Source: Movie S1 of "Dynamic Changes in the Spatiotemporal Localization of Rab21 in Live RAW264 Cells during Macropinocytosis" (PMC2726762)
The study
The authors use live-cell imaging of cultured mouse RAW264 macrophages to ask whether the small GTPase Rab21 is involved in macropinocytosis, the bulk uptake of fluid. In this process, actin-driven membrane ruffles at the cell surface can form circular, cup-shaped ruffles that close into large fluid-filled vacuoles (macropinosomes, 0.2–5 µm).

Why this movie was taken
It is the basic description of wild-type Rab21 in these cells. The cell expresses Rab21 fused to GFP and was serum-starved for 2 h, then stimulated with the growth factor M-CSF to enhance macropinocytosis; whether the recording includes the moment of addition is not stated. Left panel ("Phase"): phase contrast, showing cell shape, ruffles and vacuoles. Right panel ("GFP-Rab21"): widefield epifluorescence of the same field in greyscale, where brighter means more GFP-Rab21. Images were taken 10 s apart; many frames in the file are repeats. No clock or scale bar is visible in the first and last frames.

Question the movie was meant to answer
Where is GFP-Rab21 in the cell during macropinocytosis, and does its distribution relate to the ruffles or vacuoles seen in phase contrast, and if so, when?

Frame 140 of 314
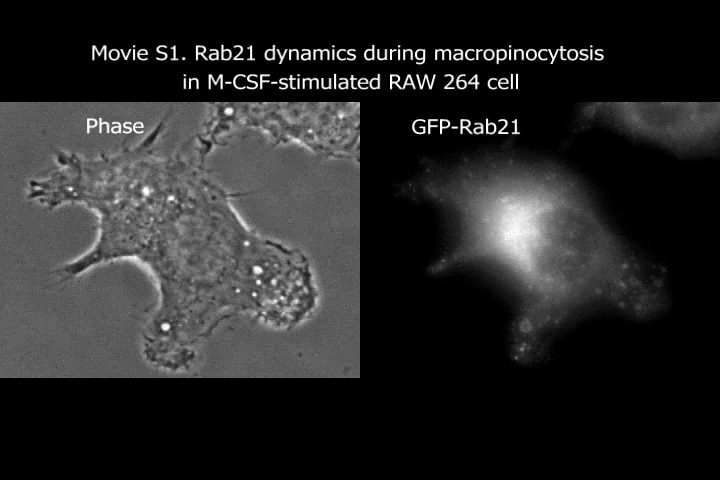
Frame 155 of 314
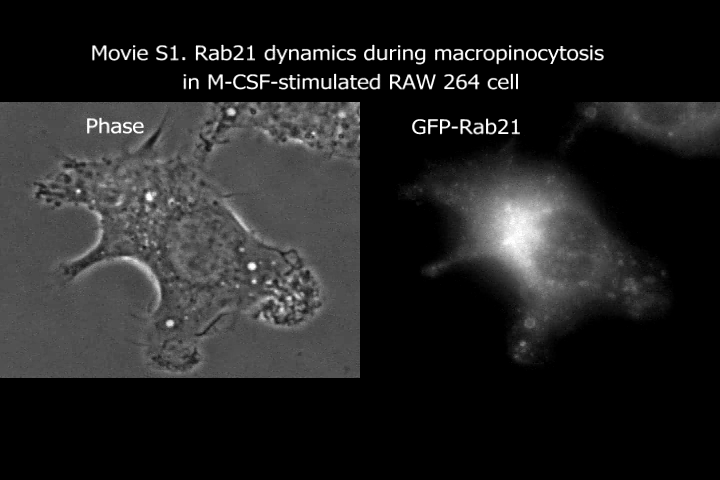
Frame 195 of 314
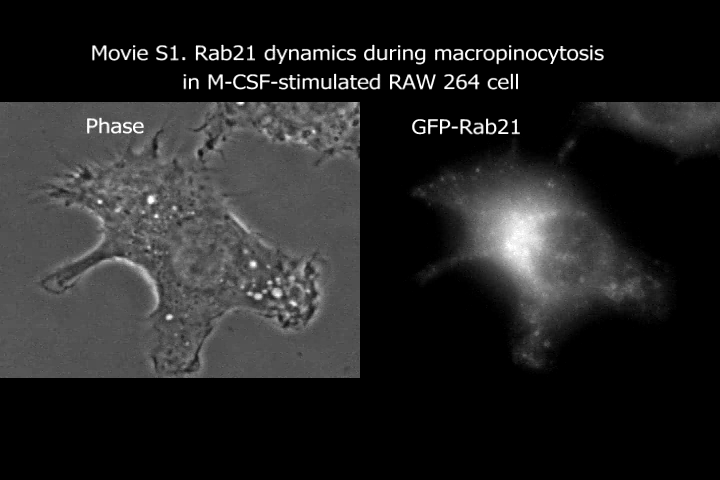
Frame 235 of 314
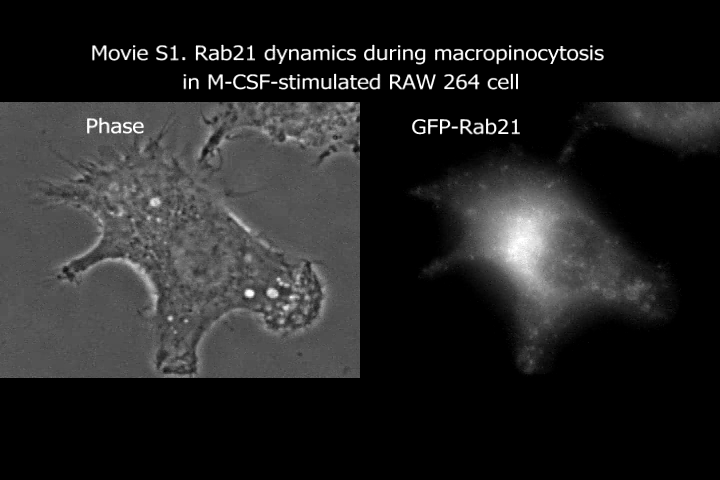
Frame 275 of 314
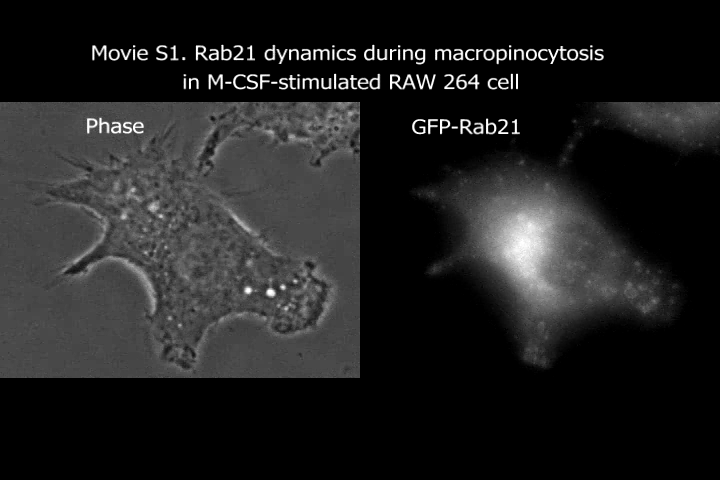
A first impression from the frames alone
Rab21 forms a line of overlapping arcs and spots linking a row of vacuoles before they resolve into two. Seen: at frames 195-215 Rab21 lies along a nearly straight, partly continuous band running from the larger rings toward the nucleus, and phase contrast shows bright vacuoles in the same row. By frames 224-235 the band has become separate rings around two larger vacuoles. Inference: the vacuoles may be lined up on a microtubule bundle and tethered or fused there, with Rab21 concentrated at their contacts or on short tubules between them. Overlap of several rings in widefield could also make a false line.

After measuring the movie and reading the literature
Rab21 patches beside and between fluid-filled vacuoles
In one macrophage, Rab21 briefly forms a partly continuous band along a row of newly swallowed vacuoles, made of vacuole rims blurring together and probably some extra Rab21-rich membrane beside them, and the smallest vacuole in the row appears to merge with its neighbour.

First, what could not be tested: no fluid dye, optical sections or microtubule label exist, so content mixing, tethering and a track are all untested, and the row was seen once, in one cell.

Macropinosomes gather at the base of this macrophage's lower-right lobe while carrying Rab21. From frames 192 to 212 their signal forms a nearly horizontal, beaded band beside phase-bright vacuoles. Midway between the two main vacuoles it is about 0.6 of the ring peaks at 192-207, falls to 0.27 by 227, rises to 0.55 at 232, and ends at 0.17-0.23. The band is real but only partly continuous, and its separation is not a clean one-way event.

The row does not resolve into two vacuoles. The two large ones were already separate at 192 and never merge. A small third vacuole touching the medium one disappears between 232 and 237, and the medium one grows. Summed volumes predict 8.6 px; 8.8-9.2 px was measured. This one event is probably fusion, though loss of focus cannot be excluded.

Is the band only blurred rims? Shells placed on every phase vacuole explain much of it. Extra signal in the row is clearly above control images in 6 of 9 images; 3 of 9 are at control level, and residuals of similar size occur elsewhere in the crop. The excess is suggestive only. It lies above the line joining the vacuoles, which argues against Rab21 marking their contacts.

Movie S7 offers an isolated macropinosome with a bright Rab21 patch and stalk outside its ring. In that one case, Rab21 ring contrast falls from 16-20 to the off-vacuole level by frame 152 as Lamp1 ring contrast rises, while the patch remains bright to 165 and lacks Lamp1 late on. An earlier, cruder measure showed no fade, and labels spoil the early controls. S6 and S5 show possible projections by eye only; S2 and S4 show none. The row itself recurs in 0 of 5 movies.

The paper reports Rab21 rings and their timing and does not discuss patches, stalks or fusion between macropinosomes, although Figure 7 shows the stalk. Tubules on macropinosomes are already known for SNX5 (nearest) and JIP4/retromer, and Rab10 tubules in this cell line. The ordinary reading is a crowd of maturing macropinosomes with small satellites. What remains new is narrow: one macropinosome where Rab21 outlasts the ring in a neighbouring patch. Whether that patch is part of the vacuole is unknown; confocal imaging with a fluid dye would tell.

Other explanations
1. Only overlapping rims at different depths, including small vacuoles invisible in phase (35%). For: shells alone give R2 about 0.55-0.7 in most images; residuals of 16-26 occur in controls. Against: excess 3-5 px outside the nearest vacuole edge at 212-227, with 217 and 222 near control level.
2. Rab21 enriched at docking contacts on a microtubule track (10%). For: the row points inward. Against: excess lies above, not on, the line between vacuoles; M and B never fuse in the record; no microtubule label.
3. Phase/GFP misregistration or time lag (5%). Zero shift was preferred in 14 of 16 images and the excess stayed; 192 and 202 preferred 2 px.

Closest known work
Nearest, opened at passages: PMC2576169: SNX5 lies on macropinosome bodies and on tubules that extend and depart along microtubules, HEK cells. Same layout; different protein and cell. PMC8325962 (opened at passages): JIP4/Phafin2/retromer tubulating subdomains on macropinosomes; Rab21 not named in passages returned. PMC8203412 (opened at passages): Rab10 tubules on microtubules in RAW264 cells, lacking Rab5 and Rab7. PMC514490 and PMC8980073 (abstracts only): Rab5 effector stimulating endosome fusion; early-late macropinosome fusion in Dictyostelium. Left as new: only that Rab21 can sit in such a patch, clear in one macropinosome, and outlast the ring. Search covered openly licensed titles and abstracts.

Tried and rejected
Splice/focus check (none). Registration-shift fit (excess remained). Automated bright-spot search in S7 captured arrows and labels. Ring median around phase-derived centres had no ring peak and gave no fade, so it was replaced by a local ring-contrast test with off-vacuole placements and Lamp1 as positive control. Angular profiles of M and B follow the perinuclear glow and are not evidence of polarity. The first band-pass display saturated in GFP.

